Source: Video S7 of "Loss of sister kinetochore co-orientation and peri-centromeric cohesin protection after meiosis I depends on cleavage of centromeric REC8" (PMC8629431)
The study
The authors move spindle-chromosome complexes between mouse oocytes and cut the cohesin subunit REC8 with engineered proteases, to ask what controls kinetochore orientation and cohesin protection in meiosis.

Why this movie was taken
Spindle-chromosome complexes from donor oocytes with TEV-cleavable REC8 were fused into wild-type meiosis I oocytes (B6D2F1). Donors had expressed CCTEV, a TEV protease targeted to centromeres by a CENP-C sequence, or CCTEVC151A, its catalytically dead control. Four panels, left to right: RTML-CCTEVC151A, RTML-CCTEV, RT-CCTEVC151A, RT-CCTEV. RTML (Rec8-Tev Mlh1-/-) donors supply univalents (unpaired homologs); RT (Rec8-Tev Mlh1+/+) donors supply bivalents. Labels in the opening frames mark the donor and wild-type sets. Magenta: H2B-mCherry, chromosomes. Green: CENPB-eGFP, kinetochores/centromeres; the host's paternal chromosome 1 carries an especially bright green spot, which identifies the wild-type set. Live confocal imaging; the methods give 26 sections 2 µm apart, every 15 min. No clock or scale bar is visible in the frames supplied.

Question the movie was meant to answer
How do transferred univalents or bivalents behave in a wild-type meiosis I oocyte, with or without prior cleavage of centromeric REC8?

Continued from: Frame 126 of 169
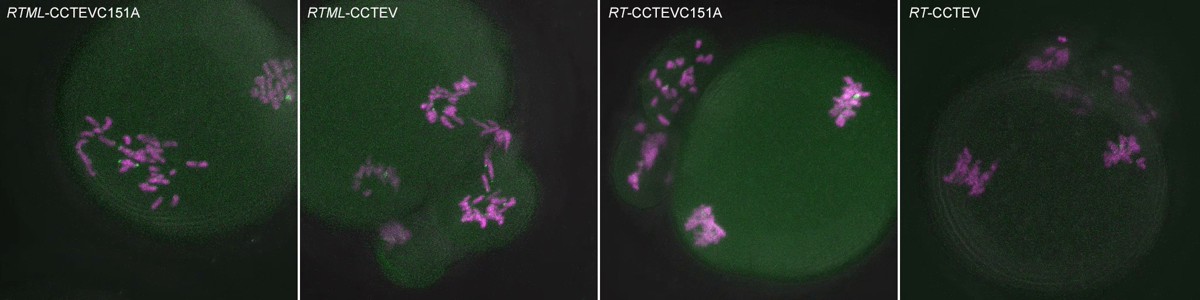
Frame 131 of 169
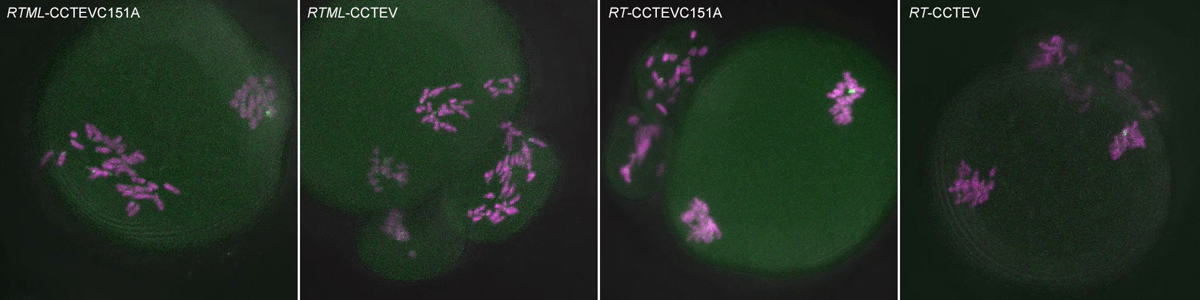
The RTML-CCTEV oocyte mostly clears its stranded donor mass within one imaging step. Many separate rods now extend from the neck to the former outer group, with about three still at the neck, so most of the opposing attachments have probably been released. Segregation is unequal: the polar body holds about 60% of the donor H2B signal. The retained donor set opens into slender rods, and about six form a separate group near the cortex, probably the clump that adjoined the inner group one step earlier. Roughly 50 rods can be told apart across both compartments, more than the 40 univalents of a full set, and they are about 30% thinner than the univalents were before anaphase. Both fit sisters having separated into single chromatids, which could no longer biorient on a meiosis II spindle, although blur makes count and width approximate. Both wild-type halves loosen too, consistent with prometaphase II.

RTML-CCTEVC151A univalents shift into an elongated scatter. The cortex bulges slightly beside their undivided wild-type bivalents, probably over a nearby spindle, but anaphase has not begun. In RT-CCTEVC151A, the CENPB-bright dyad stays within its plate; RT-CCTEV sets remain gathered.

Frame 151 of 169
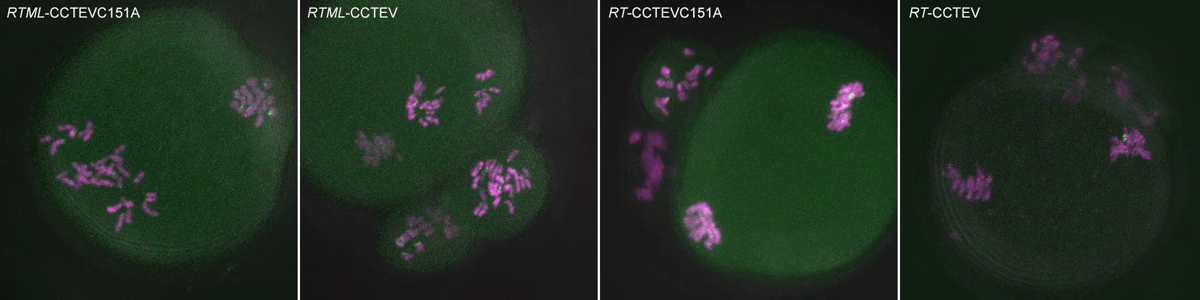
The RTML-CCTEV oocyte settles into meiosis II with donor chromosomes that move but do not congress. The retained rods first open into a ring, then string out along one axis until they reach the small cortical group, and finally separate into a larger cluster and a smaller one. Single chromatids would probably behave this way: lacking a sister to supply opposing tension, each drifts toward either pole of a new spindle. By contrast, univalents forced to segregate with centromeric REC8 intact yield dyads that biorient in meiosis II (PMC3898714). The retained wild-type set nearby loses one or two bodies for a time but ends as one rounded cluster. In the donor polar body, the last rods at the neck stay one more step, then join the others in a loose ring and a cluster, so the stranded mass is cleared.

RTML-CCTEVC151A univalents disperse into three clumps, some V-shaped as if sisters remain joined. Their intact wild-type set argues against anaphase. RT-CCTEV donor chromosomes line up side by side in a short band, apart from one small stray near the cortex, further weakening my case for lost cohesion. RT-CCTEVC151A remains arrested, probably at metaphase II.

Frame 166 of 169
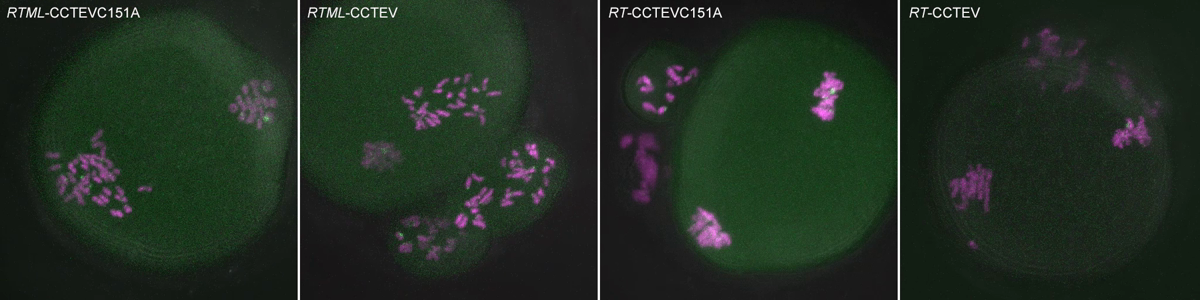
The RTML-CCTEV oocyte stays in an M-phase-like state, but its retained donor chromosomes still cannot build a plate. Over about three imaging steps, the two groups lose their separation and become one open field of short, simple rods, while the wild-type set in the same cytoplasm stays in one cluster. This supports single chromatids without a sister to supply opposing tension. Polar-body rods also spread, some toward the neighbouring polar body.

RT-CCTEV donor chromosomes instead remain a band of parallel bodies, one stray aside. Cleaving centromeric REC8 beforehand therefore did not produce the same scatter; pericentromeric REC8 beyond CCTEV's reach probably still holds many sisters, and perhaps survives only where sisters were not bioriented in meiosis I.

RTML-CCTEVC151A univalents regather from three clumps into one cluster, with their wild-type set undivided, so the earlier dispersal was not anaphase and arrest persists. In RT-CCTEVC151A, a wild-type dyad leaves the plate briefly and rejoins it, consistent with continuing attachment correction at metaphase II.

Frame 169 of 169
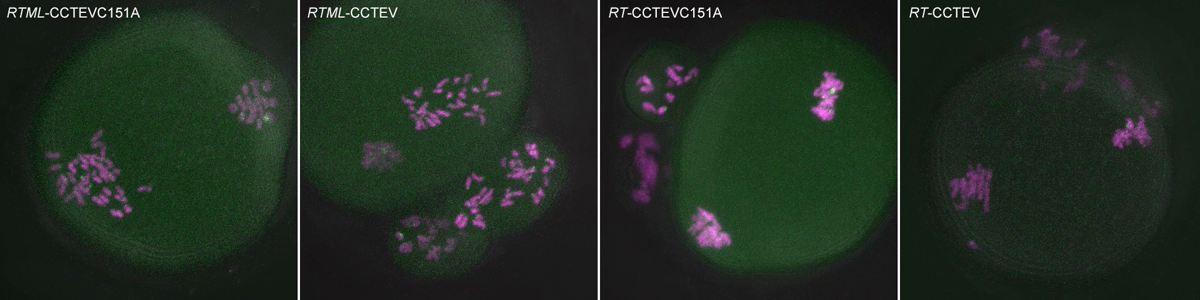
No chromosome moves in any of the four oocytes. Every body keeps the same place and shape, even univalents that had been shifting between imaging steps, so the last image is probably held, and this stillness is not evidence of a stable arrest.

The end states therefore rest on the earlier frames. RTML-CCTEVC151A never divided, consistent with univalents that kept their centromeric REC8 sustaining the checkpoint, as in Mlh1-/- oocytes with inactive protease (PMC3898714). RTML-CCTEV divided late and ends with scattered donor rods, probably single chromatids, beside a gathered wild-type set. Both bivalent oocytes divided earlier and end with gathered donor sets, apart from the RT-CCTEV stray.

Sister biorientation in meiosis I, rather than centromeric cleavage alone, thus probably accompanies loss of the cohesion needed in meiosis II. Tension could displace REC8's protection, but at meiosis II deprotection needs APC/C activity rather than tension (PMC8013787). Alternatively, any CCTEV still on the univalents had about 3 h longer to cut pericentromeric REC8 before their division. These remain guesses: protectors and sister pairing were not visible, and each condition is one oocyte.

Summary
Separase divides chromosomes when APC/C releases it, cutting arm REC8 while centromeric REC8 is protected and sister kinetochores face one pole. Donor and wild-type sets share this control. Times are approximate and counted from the first image: the picture changes every five movie frames, taken here as 15 minutes.

RT-CCTEVC151A enters anaphase I first (by frame 21, about 1 h) and RT-CCTEV next (by frame 31, 1.5 h), each with donor and wild-type sets together. The RTML oocytes wait, probably under checkpoint signalling from univalents. RTML-CCTEV divides by frame 91 (4.5 h), when its donor univalents, packed into a band, stretch into rods. A central donor mass lags from frame 96, mostly clears by frame 131 (6.5 h) and leaves the neck by frame 141 (7 h). RTML-CCTEVC151A never divides in about 8.25 h.

Afterwards RTML-CCTEV donor rods scatter, probably as single chromatids: about 50 can be told apart, and they are about 30% thinner than the univalents were. RT donor sets mostly stay gathered in an apparent meiosis II state.

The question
The movie answers this clearly for gross behaviour and partly for mechanism. Without active CCTEV, univalents shuffle and never divide (frames 1–169), as expected if co-oriented sisters cannot gain bipolar tension. After CCTEV cleavage, univalents form a band (frame 86) and separate toward both poles (frames 91–131), although unevenly, suggesting that centromeric REC8 normally prevents sister biorientation. Earlier work agrees: kinetochore-targeted TEV split sister kinetochores and let univalents congress (PMC3898714). That work also found that cohesin near kinetochores strengthens the checkpoint, so division here may reflect biorientation, a weaker checkpoint or both. Bivalents divide with the wild-type set in either case (frames 21–56), so earlier cleavage caused no obvious segregation failure or lasting dispersal of the main set (frame 169). Kinetochore orientation and sister pairing are rarely resolved, protection is not tested directly, and each condition is one oocyte.

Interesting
1. A central mass of donor chromatids, briefly strung to both groups, resolves toward both poles (frames 96–141), while wild-type bivalents separate cleanly. It carries CENPB spots at both ends (frame 116), and the polar body finally holds about 60% of the donor H2B signal. Merotelic attachments or incompletely cleaved cohesin could explain it. I am moderately sure that the cause lies in the donor chromosomes. Higher-resolution kinetochore and microtubule imaging, with REC8 staining, would distinguish them.

2. In RTML oocytes, wild-type bivalents wait although often gathered in a plate, and in RTML-CCTEV they divide with the univalents (frame 91). Donor kinetochores may restrain APC/C across the cytoplasm. I am fairly sure of the delay, less of its cause, since the oocytes may not start at the same meiotic age. MPS1 inhibition and securin or cyclin B1 reporters would test it.

3. RT-CCTEV donor chromosomes scatter after meiosis I (frame 76), then regain a band with about the same H2B signal as before (frame 111), apart from one later stray (frames 141–169) and a few faint bodies near the polar bodies that cannot be assigned. Enough pericentromeric cohesin may survive to allow slow congression. I am unsure, since control dyads also spread. Chromosome spreads with centromere and REC8 staining, then egg activation, would test it.

